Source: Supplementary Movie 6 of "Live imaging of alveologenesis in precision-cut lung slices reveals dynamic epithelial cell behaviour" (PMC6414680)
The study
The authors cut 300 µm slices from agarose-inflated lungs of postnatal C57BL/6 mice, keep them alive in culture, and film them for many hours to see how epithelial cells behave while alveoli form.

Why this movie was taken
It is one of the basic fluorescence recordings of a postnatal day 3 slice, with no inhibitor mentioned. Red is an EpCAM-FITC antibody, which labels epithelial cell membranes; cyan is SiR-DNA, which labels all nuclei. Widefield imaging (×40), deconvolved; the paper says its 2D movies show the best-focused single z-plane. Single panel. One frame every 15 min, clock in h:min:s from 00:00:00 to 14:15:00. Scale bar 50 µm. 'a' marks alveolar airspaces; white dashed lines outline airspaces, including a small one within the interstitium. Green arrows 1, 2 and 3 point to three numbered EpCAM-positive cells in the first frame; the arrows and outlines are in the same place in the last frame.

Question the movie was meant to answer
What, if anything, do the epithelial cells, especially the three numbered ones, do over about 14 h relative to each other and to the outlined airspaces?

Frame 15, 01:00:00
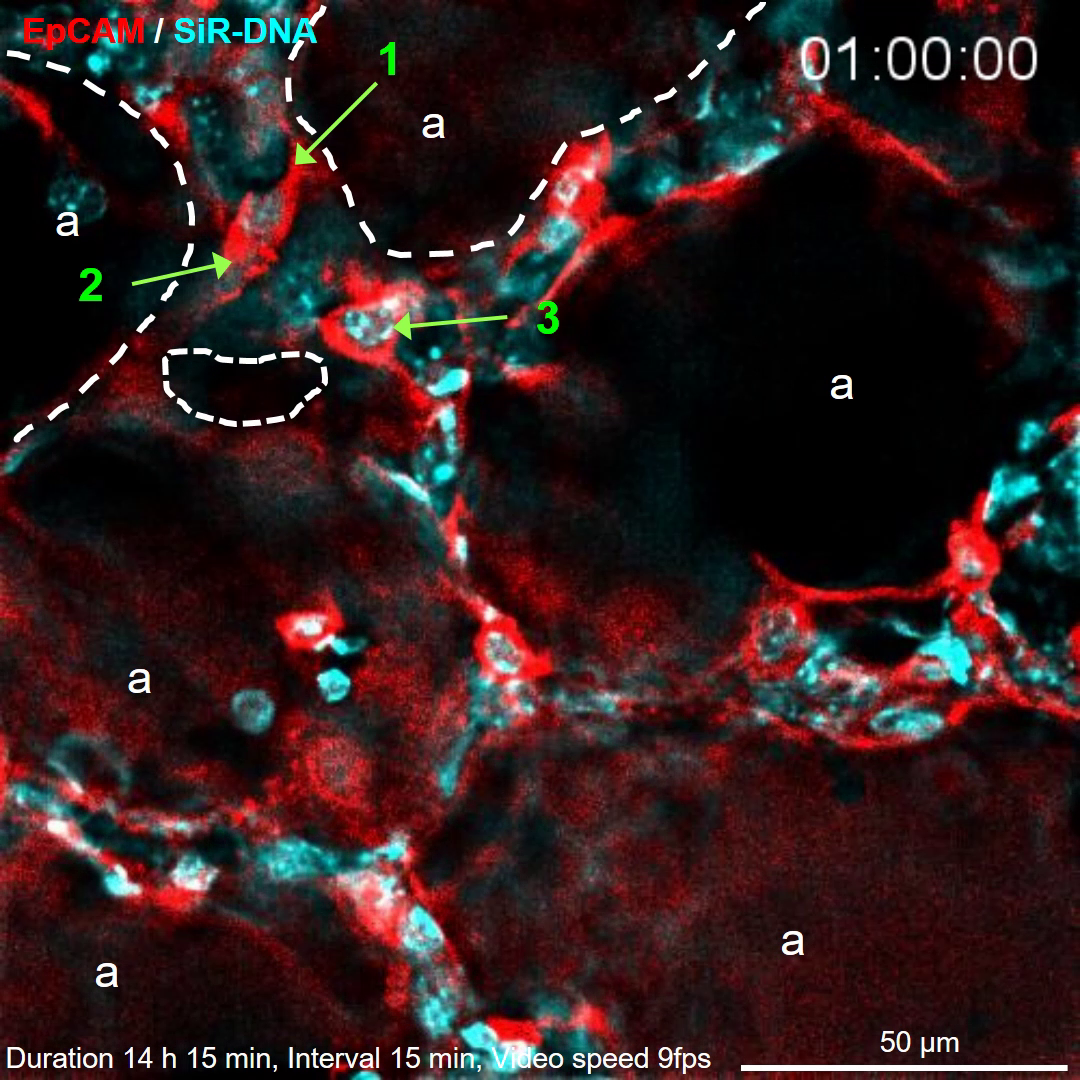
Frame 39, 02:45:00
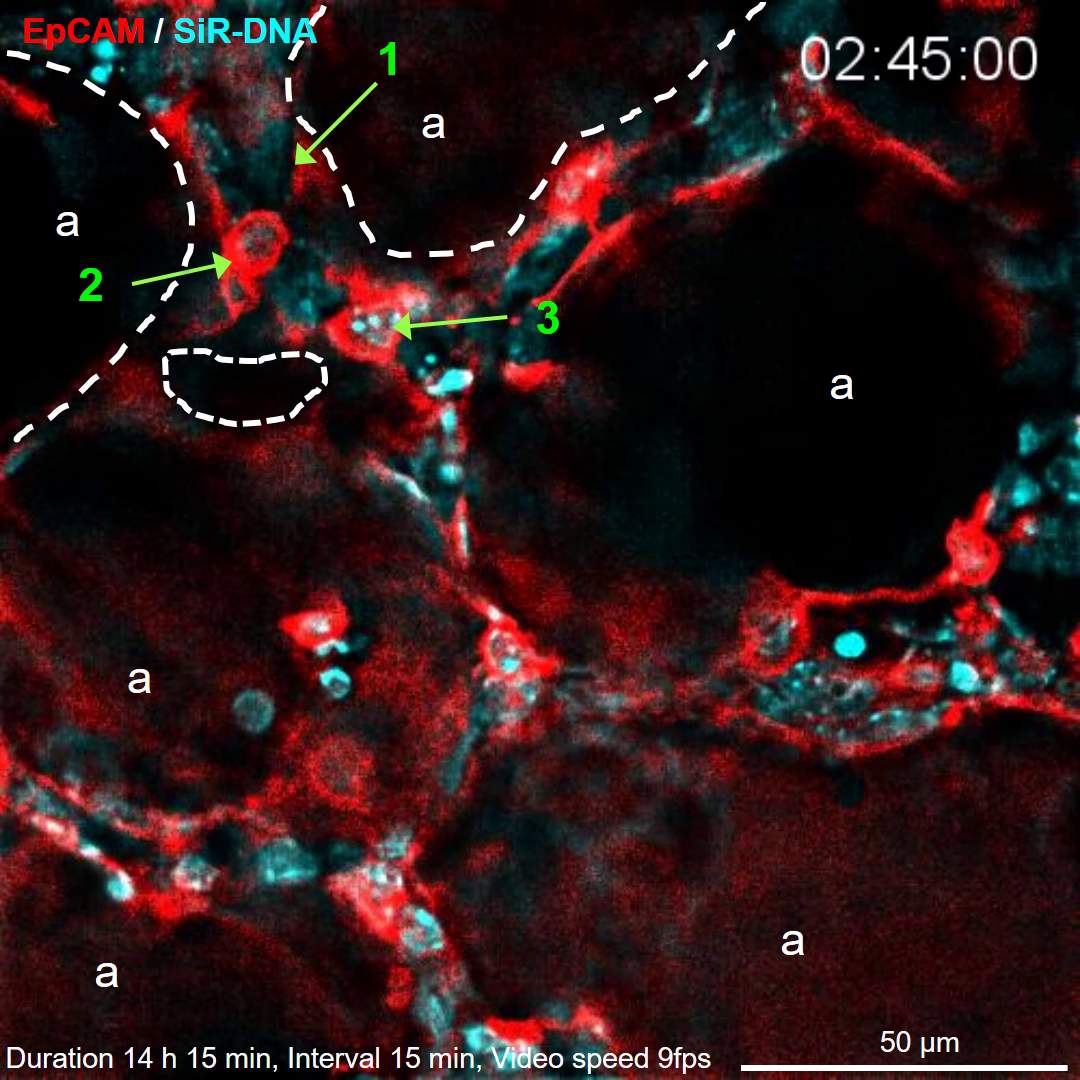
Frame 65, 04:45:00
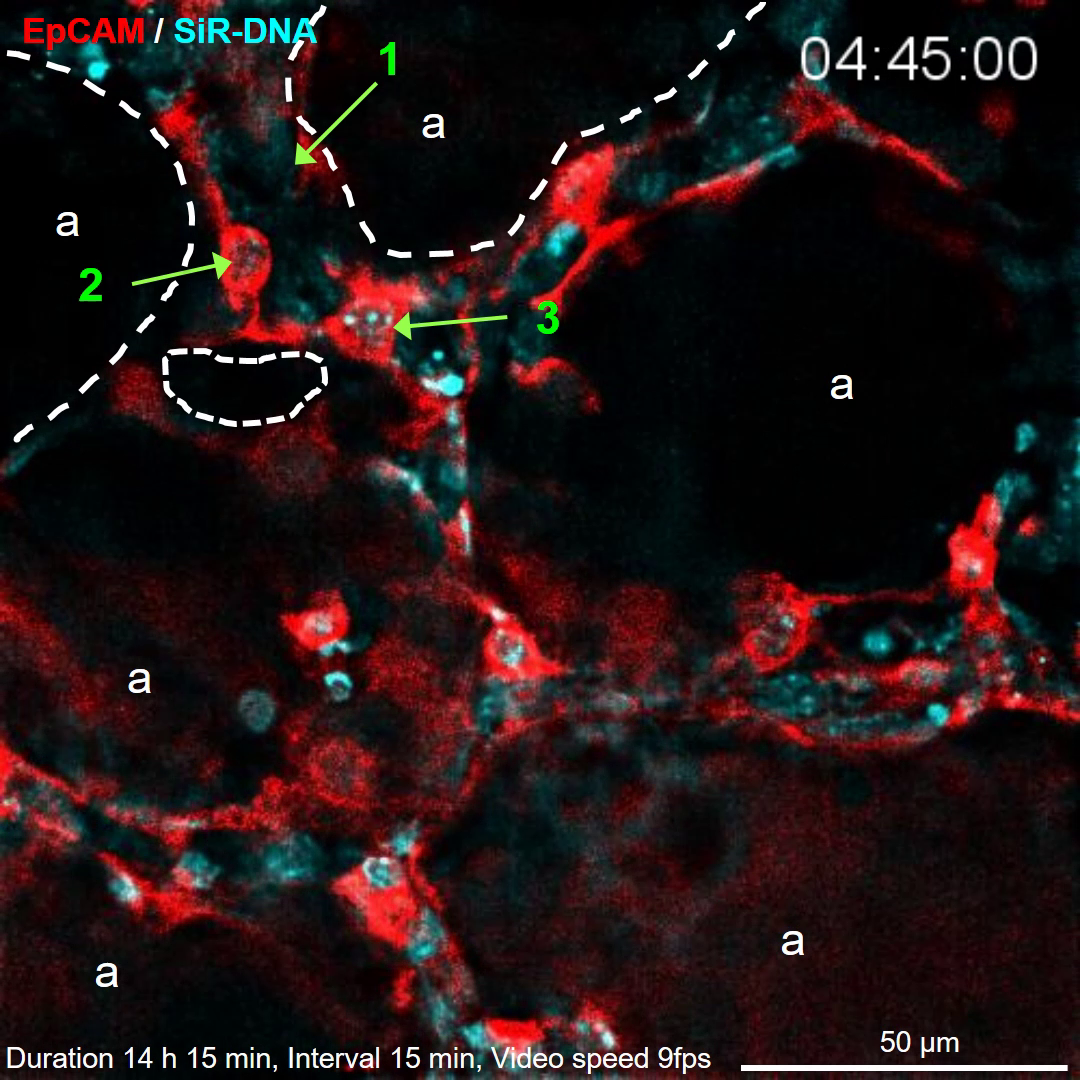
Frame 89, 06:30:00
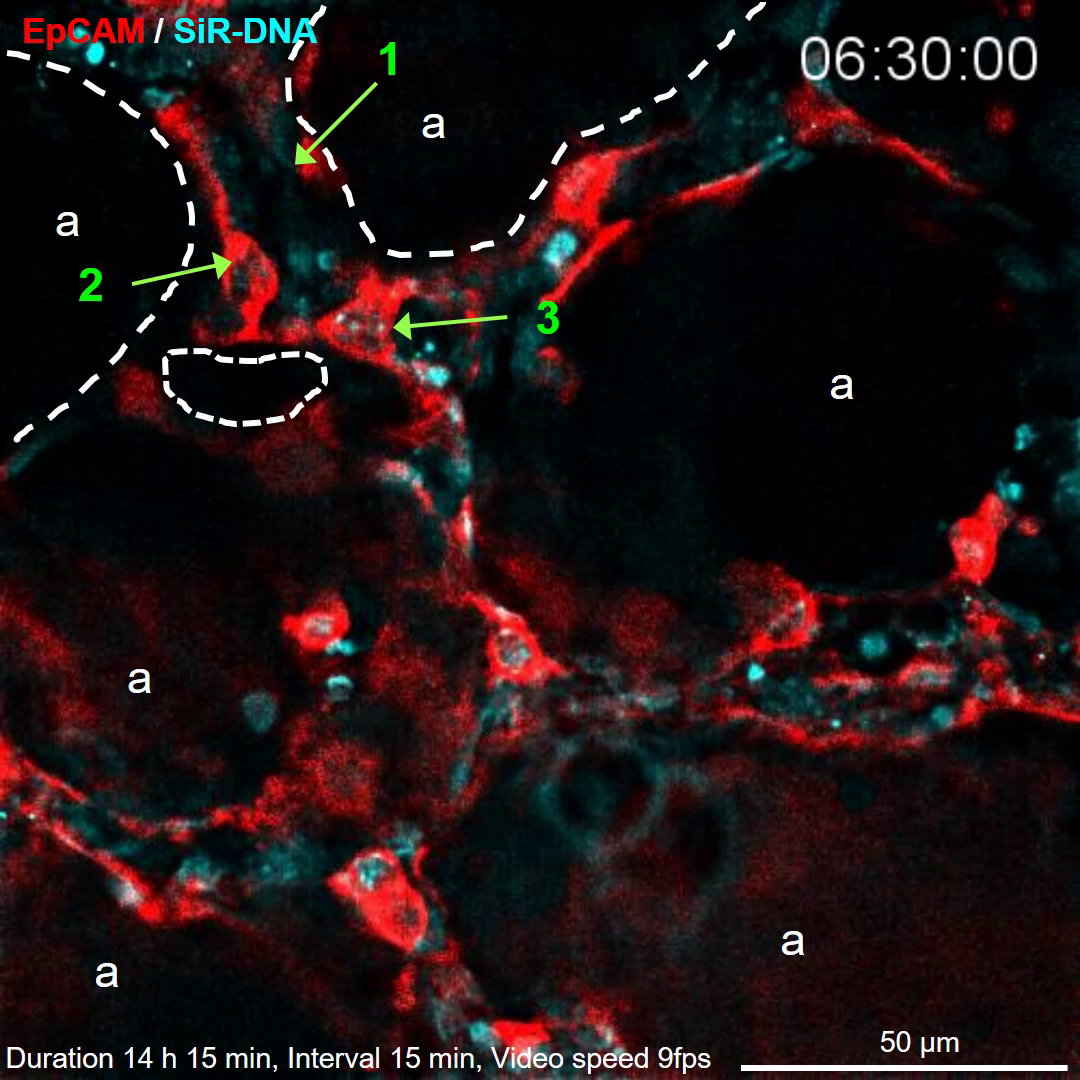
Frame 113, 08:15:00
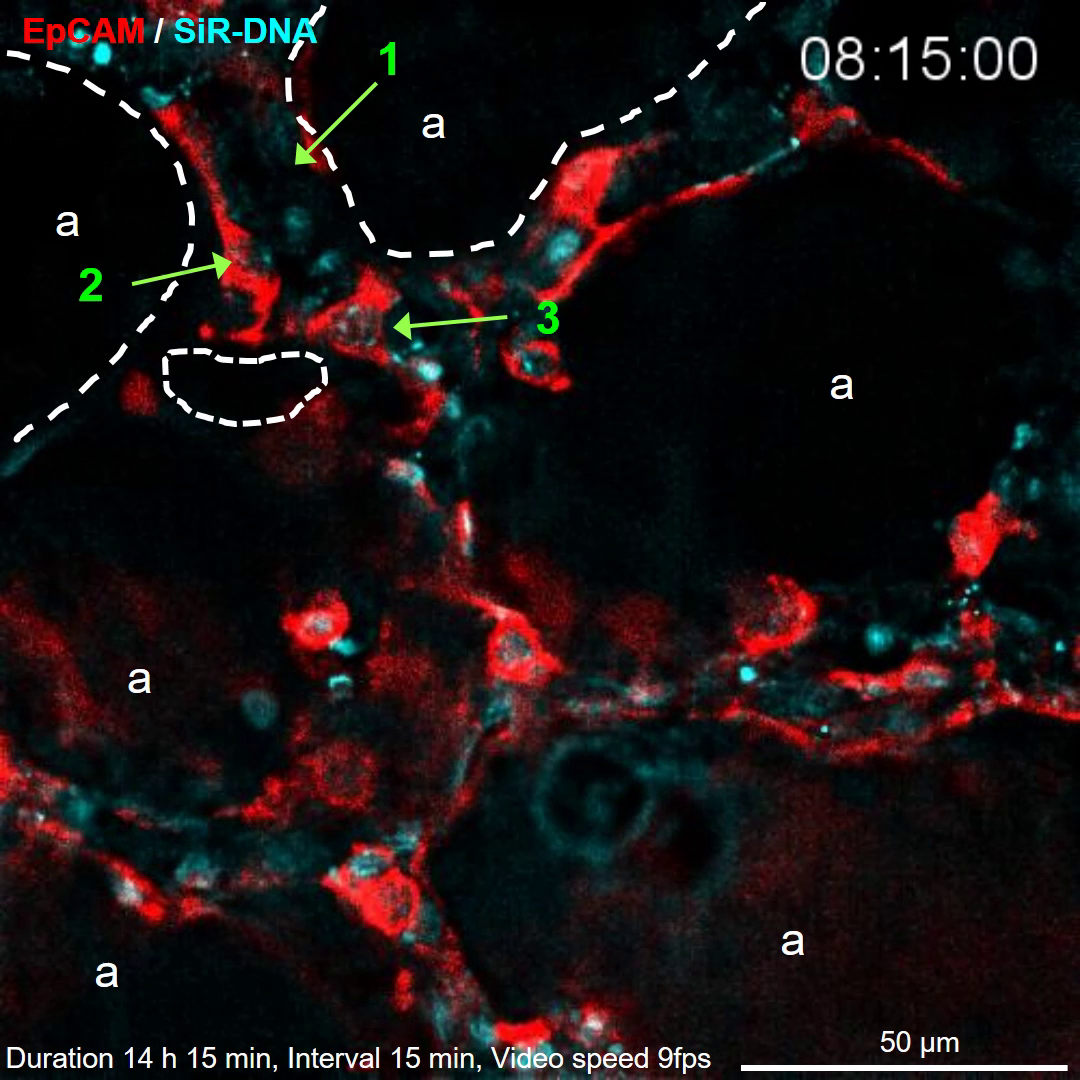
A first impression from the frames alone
Separated epithelial cells gather into one group beside the small space, with body movement from one side and a process from the other. In the frames, the nucleus traced from cell 1 moves about 11 µm along the wall by 6:30, leaving one airspace edge. Cell 3 sends a process along the near edge of the small space, and its nucleus creeps about 6 µm the same way. EpCAM-negative nuclei separate the cells at the start, and EpCAM-positive membrane spans the gap at the end. A thin EpCAM/DNA-positive sliver lower in the same septum stays almost fixed, which argues against whole-field drift. Inference: active epithelial migration and clustering, not only septal growth by mesenchyme, brings epithelium to a presumptive new airspace.

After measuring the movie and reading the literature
Separated lung epithelial cells join beside small space
In a living slice of newborn mouse lung, one epithelial cell of a pair slides about 10 µm along a wall, a third cell sends out a short arm, and they touch after about 3.75 hours beside a small gap, which is an event the authors themselves describe for this movie.

What could not be tested comes first. There is one event in one plane. No z-stack shows whether the cells were already joined out of plane, no inhibitor was applied to these cells, and no mesenchymal marker is present.

In this postnatal day 3 lung slice, an EpCAM-positive pair lies across the wall between two airspaces and a third epithelial cell lies to its right. EpCAM-negative nuclei and no in-plane epithelial membrane separate them at the start.

The first reader's main movement is there. Cell 1's nucleus travels about 10 µm by 6-6.5 h. The value holds with the arrow overlay masked, with jittered starting points, and with a track seeded only at 0 h. The kymograph shows the body sliding with it. Four of five EpCAM-negative nuclei tracked the same way ended within 0.6-3.4 µm; the fifth track failed. The surroundings are not perfectly still: one of eight red landmarks moved 5.2 µm, and two objects in the same wall moved 1.4-2.7 µm, partly in cell 1's direction. Wall motion could add a little but not 10 µm.

Contact is made from both sides. A short spur from cell 3 and a tail from the pair meet at 3.75 h. Most reference regions do not change at that step, so it is not a field-wide focus jump. Local tilt remains possible.

Three details need correcting. Cell 3's nucleus moves mostly 3-5 µm, and late; 6 µm appears only in noisy final frames. The link weakens at about 8-11 h. The ring seen from 7.5 h is not the tracked nucleus, and its interior has little DNA signal, so the final group cannot be tied to cell 1. Similar dark-centred rings appear in the paper's control stills, and SiR-DNA fades in all three movies measured.

The interpretation is partly supported. Local active movement is the best reading of the first 7 h, but that the cells drive it is inferred, and the space already exists at 0 h.

The core is not new. The paper says cells 1 and 2 migrate to this small airspace and meet cell 3, and shows it in Fig. 3d. Its population tracks contain movements of this size, lowered by blebbistatin. A reviewer warned about focus drift and the authors answered with 3D movies; of three other movies opened, one shows gathering by eye. Later 4D work reports clustering and extension with mesenchymal support. What remains is timing, two-sided contact, a neighbour control and a caution about the ring.

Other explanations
Percentages overlap because rivals can coexist.
1. Local focus change or tilt exposing an already joined sheet (about 15% for the contact, about 50% for the later ring). For: single plane; ring-shaped SiR ghosts and changing diffraction rings; faint EpCAM lines near the gap by 1-1.5 h; reviewer 2 raised focus drift for the 2D movies. Against: extensions advance over frames and most reference regions do not jump. Needs the z-stack, not available.
2. Whole-field drift or septum shift (under 5% as the full cause). Against: checks. Shared wall motion of 1-3 µm may contribute.
3. Continued antibody labelling (about 5%). For: EpCAM-FITC is in the imaging medium and bright EpCAM area rises in Movie 5d, 0.15 to 0.25. Against: here it falls, 0.14 to 0.08, and nuclear movement is not explained.
4. Passive pull by contracting mesenchyme (about 15%). For: ring contraction in PMC11949025. Against, weakly: the nearly still nucleus between the cells. Not tested.

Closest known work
PMC6414680 (opened; the source): same movie, cells, migration and meeting. Left as new: only contact time, two-sided extension and the neighbour control.
PMC11949025 (opened, passages): 4D imaging of P5 slices; epithelial cells cluster, balloon and flatten, F-actin at the leading edge of extending AT2 cells, mesenchymal ring contraction as support. Same kind of behaviour in 3D; different age and labels.
PMC7658195 (opened, passages): same lab, P3 EpCAM-FITC slices; 12% of wild-type against 5% of Vangl2Lp/+ cells move 5-11 µm. Same assay and scale; no contact event in passages read.

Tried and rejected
Whole-field drift: rejected by landmarks and control nuclei. Global phase correlation failed on a library argument. Field-wide focus jump at contact: rejected. Fixed-window SiR tracking of cell 1's nucleus: failed (minimum correlation 0.03; it gave about 2 µm). Unseeded peak: locks onto the arrow overlay at 5-6.5 h; replaced by overlay-masked tracking with seed jitter, which failed on 1 of 5 control nuclei. Late ring as cell 1's nucleus: rejected. Connected-component linkage flickers with threshold, support only. Scoring this event in DMSO against blebbistatin: not feasible.

